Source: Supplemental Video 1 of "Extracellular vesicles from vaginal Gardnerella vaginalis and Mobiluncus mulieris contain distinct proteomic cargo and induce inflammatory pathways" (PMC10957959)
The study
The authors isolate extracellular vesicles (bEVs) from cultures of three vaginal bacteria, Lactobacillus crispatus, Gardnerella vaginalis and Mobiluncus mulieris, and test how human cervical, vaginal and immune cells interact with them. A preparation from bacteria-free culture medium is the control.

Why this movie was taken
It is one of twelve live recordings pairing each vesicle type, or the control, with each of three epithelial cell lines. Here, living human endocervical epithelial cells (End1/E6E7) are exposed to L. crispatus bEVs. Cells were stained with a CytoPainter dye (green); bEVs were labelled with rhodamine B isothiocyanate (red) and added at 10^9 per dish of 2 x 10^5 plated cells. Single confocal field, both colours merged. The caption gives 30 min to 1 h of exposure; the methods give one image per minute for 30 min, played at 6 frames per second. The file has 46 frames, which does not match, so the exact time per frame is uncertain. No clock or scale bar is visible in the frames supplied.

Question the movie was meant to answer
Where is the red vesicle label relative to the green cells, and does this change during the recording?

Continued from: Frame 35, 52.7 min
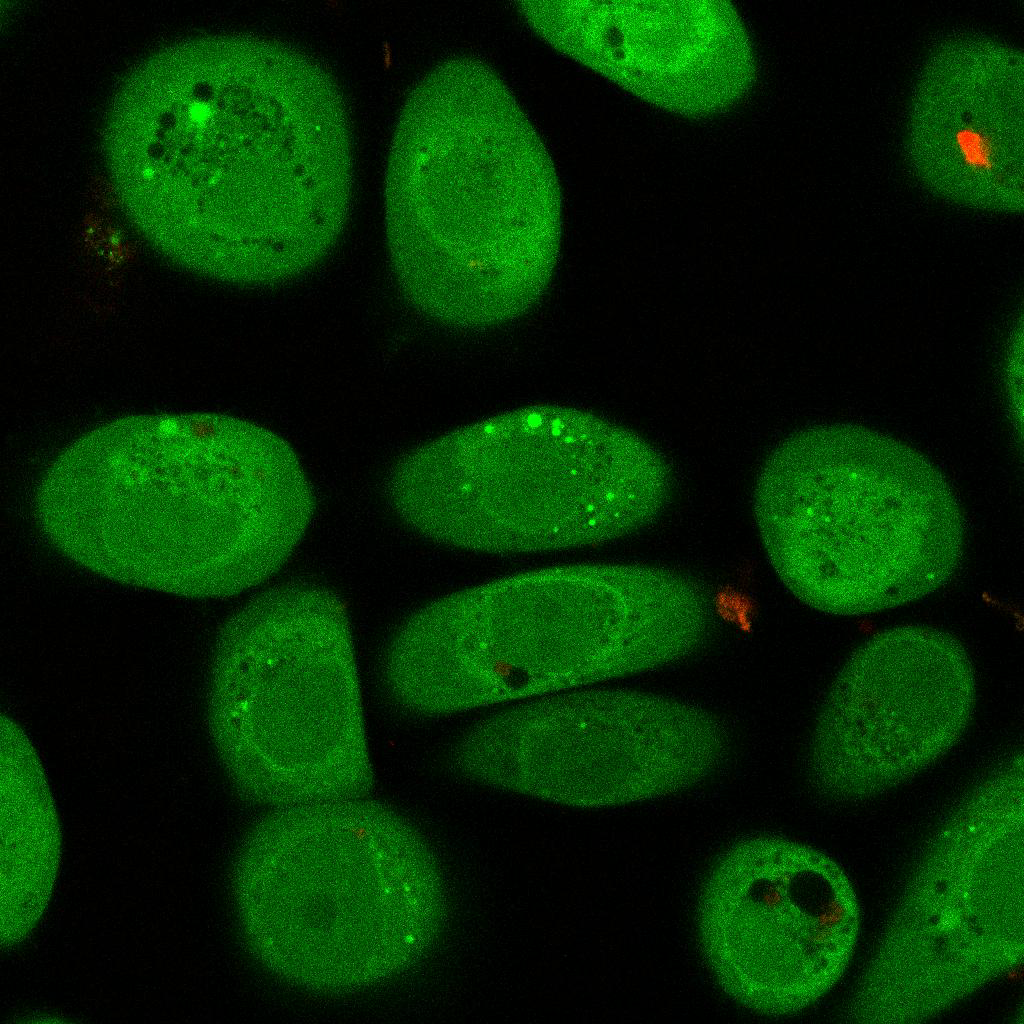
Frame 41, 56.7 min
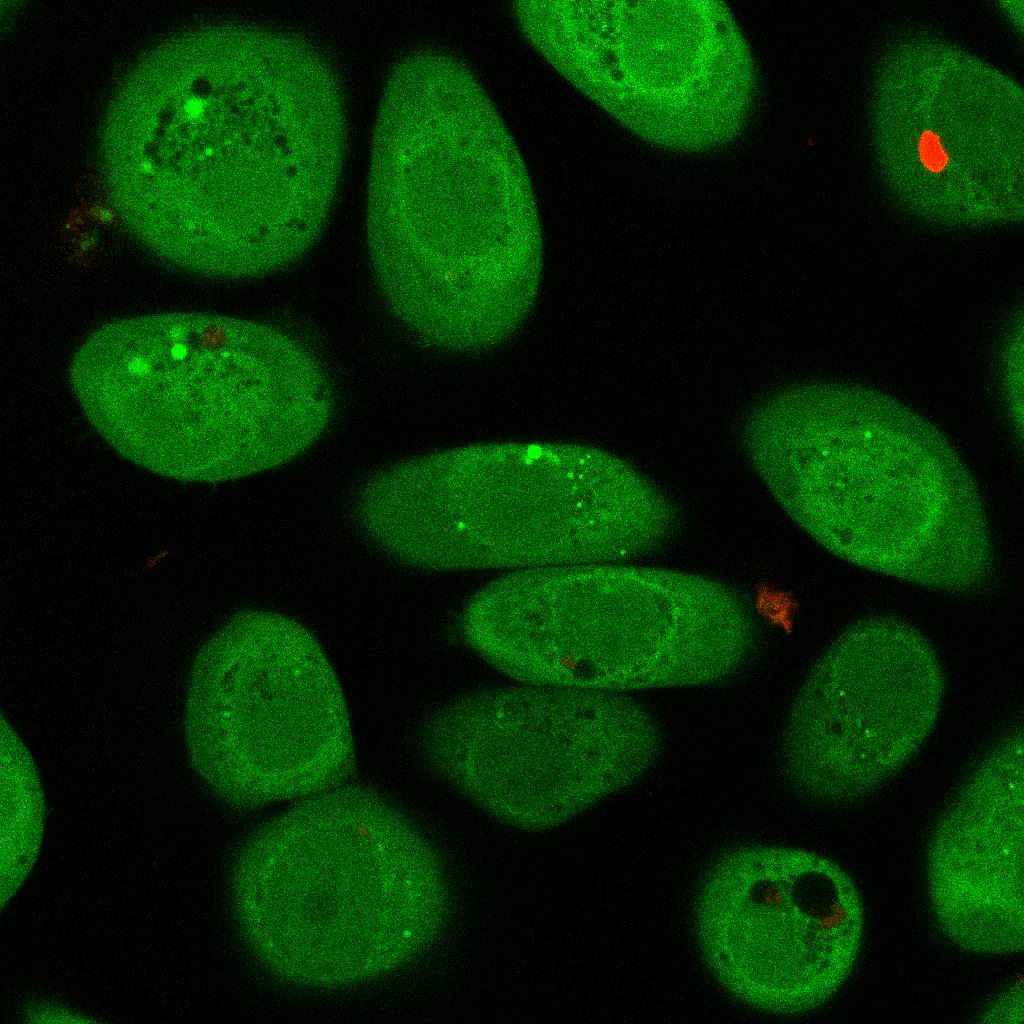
The strongest sign of uptake comes in the partly visible cell. Its rhodamine clump becomes a compact, smooth oval, and from about 54.7 min a sharply outlined gap of the same shape opens in the CytoPainter, with cytoplasm all round it. Inside the gap CytoPainter falls to about 60% of the surrounding level by 56.7 min. The clump therefore now occupies space in the cell's own plane, probably in a large phagosome-like or macropinosome-like compartment, with a deep surface pocket still possible. Since cytoplasm had shown across it earlier, it probably moved into this plane; the engulfing step itself is not seen.

The elongated cell breaks its last contact by 53.3 min and crawls away from its neighbour, with the nucleus trailing its vacuole-rich cytoplasm. Faint, frilly membrane appears first ahead of it, then at the flank where its pointed corner withdrew, and is mostly gone by 56.7 min; probably these are actin-driven ruffles, with retraction fibres possible. Its rounded rhodamine compartment travels with the advancing side and stays separate from the CytoPainter bodies, which increase from one evident body to several, by gathering or by entering focus.

The small oval cell pulls in its rear and advances, carrying its label and vacuole; the large clump keeps just ahead of its front, consistent with pushing or attachment. The gap spot beside the far-side cell disappears without matching internal label. The vacuolated cell's deposits persist, and outside the partly visible cell internal label shows no general rise.

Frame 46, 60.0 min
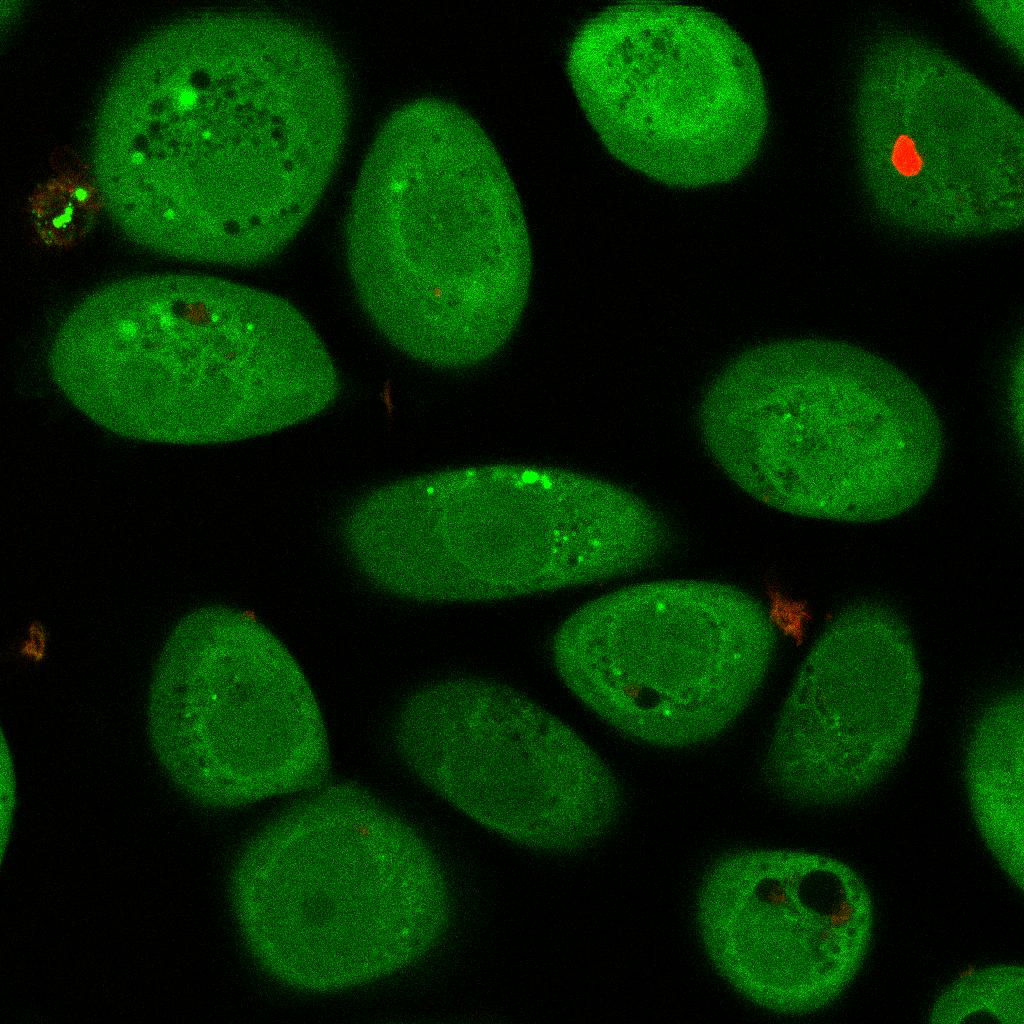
The cells keep crawling by letting go of their rears at different speeds. The small oval cell shortens steadily, parting from the cells on either side and rounding up, probably by actomyosin contraction. Its rhodamine deposit and vacuole stay paired throughout. The large clump shifts less than the cell's advancing front, so the gap closes, consistent with pushing or loose attachment. Two other cells release more suddenly: the one above the clump loses its pointed end between 58.7 and 59.3 min, and a cell at the field's edge draws its hidden end into view by 60.0 min.

In the partly visible cell, the smooth rhodamine body keeps its size and its CytoPainter gap as the cell moves, as expected of an engulfed clump. The elongated cell carries its rhodamine compartment beside a dark vacuole, again suggesting endolysosomal storage. The perinuclear spots in the upper oval cell and the polygonal cell persist. The mixed-label specks beside the vacuole-rich cell now form a rounded body, favouring a shed cell fragment over a protrusion. The round cell again carries a marginal spot that does not enter.

The recording thus ends with stable internal deposits in a few cells, label on surfaces and in the medium, and no wave of uptake across the layer, but with a few local changes that look like entry.

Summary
Epithelial cells keep taking up membrane and fluid through endosomes while actin-driven spreading and actomyosin contraction carry them across their substrate. In this sparse endocervical layer, a few cells already held apparently internal rhodamine deposits at nominal 30.0 min, while other label lay at cell margins or in the medium. The elongated cell stretched, held its tail and released it suddenly between 38.7 and 39.3 min. Another abrupt rear release followed at 47.3–48.0 min. Its rhodamine compartment left and re-entered the plane but survived to 60.0 min, as did deposits in the small oval and vacuolated cells. Such cargo is probably endolysosomal. A bright clump met the partly visible cell at about 42 min, came within its outline after about 44.0 min, and from about 54.7 min filled a sharp gap in the CytoPainter. In the oval cell to its left, a small spot at the margin at 40.7 min moved steadily in and lay near the nucleus by 52.7 min. Overall, cells moved far more than label accumulated.

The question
Partly answered. Rhodamine lies between cells, at margins and apparently in the cytoplasm, often beside dark vacuoles, and the total inside most cells shows no general rise. Three local changes could be uptake. The clump in the partly visible cell is the strongest: from irregular and outside it became smooth, with CytoPainter excluded from it to about half the surrounding level by 60.0 min. The small spot moved from margin to perinuclear cytoplasm, and the polygonal cell's faint perinuclear spot became at least twice as bright between the start and about 48 min. A deep surface pocket, surface flow or a focal shift could still explain each in turn. Endocervical cells given the bacteria-free preparation show almost no clumps outside but do hold a few dimmer, stable deposits beside vacuoles. Dim internal deposits are therefore weaker evidence for vesicle entry than the changes seen here. Display settings may differ between recordings, rhodamine is not proof of intact vesicles, and the uncertain timing prevents rates.

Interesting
1. Label sits beside large vacuoles in the vacuolated and small oval cells, while many cells have little. Uptake or storage may depend on a cell's prior endolysosomal state, but the control's similar, dimmer deposits suggest that autofluorescence or carried-over dye contributes. In intestinal epithelial cells, vesicles of another commensal reach perinuclear LAMP1-positive endolysosomes (PMC7015872). LAMP1 or LysoTracker, unstained and dye-only controls, and z-stacks would test it.

2. The cells handle attached label differently. The partly visible cell seems to enclose a clump far larger than any vesicle, which would need a phagocytosis-like or macropinocytic route rather than a coated pit, whereas the round cell, the earlier triangular one, carries marginal spots without drawing them in. Whether its spot at 60.0 min is the one seen at 46.0 min is unsure. Surface quenching of accessible dye, actin inhibitors and volumetric tracking would separate binding from entry.

3. A rounded body with both labels appears beside the large vacuole-rich cell by 52.7 min and persists to 60.0 min. It could be a shed fragment that recycles vesicle cargo, an apoptotic body or dye-bearing debris. I have low confidence in its origin; membrane and annexin V labelling, with wider-field tracking, would help.

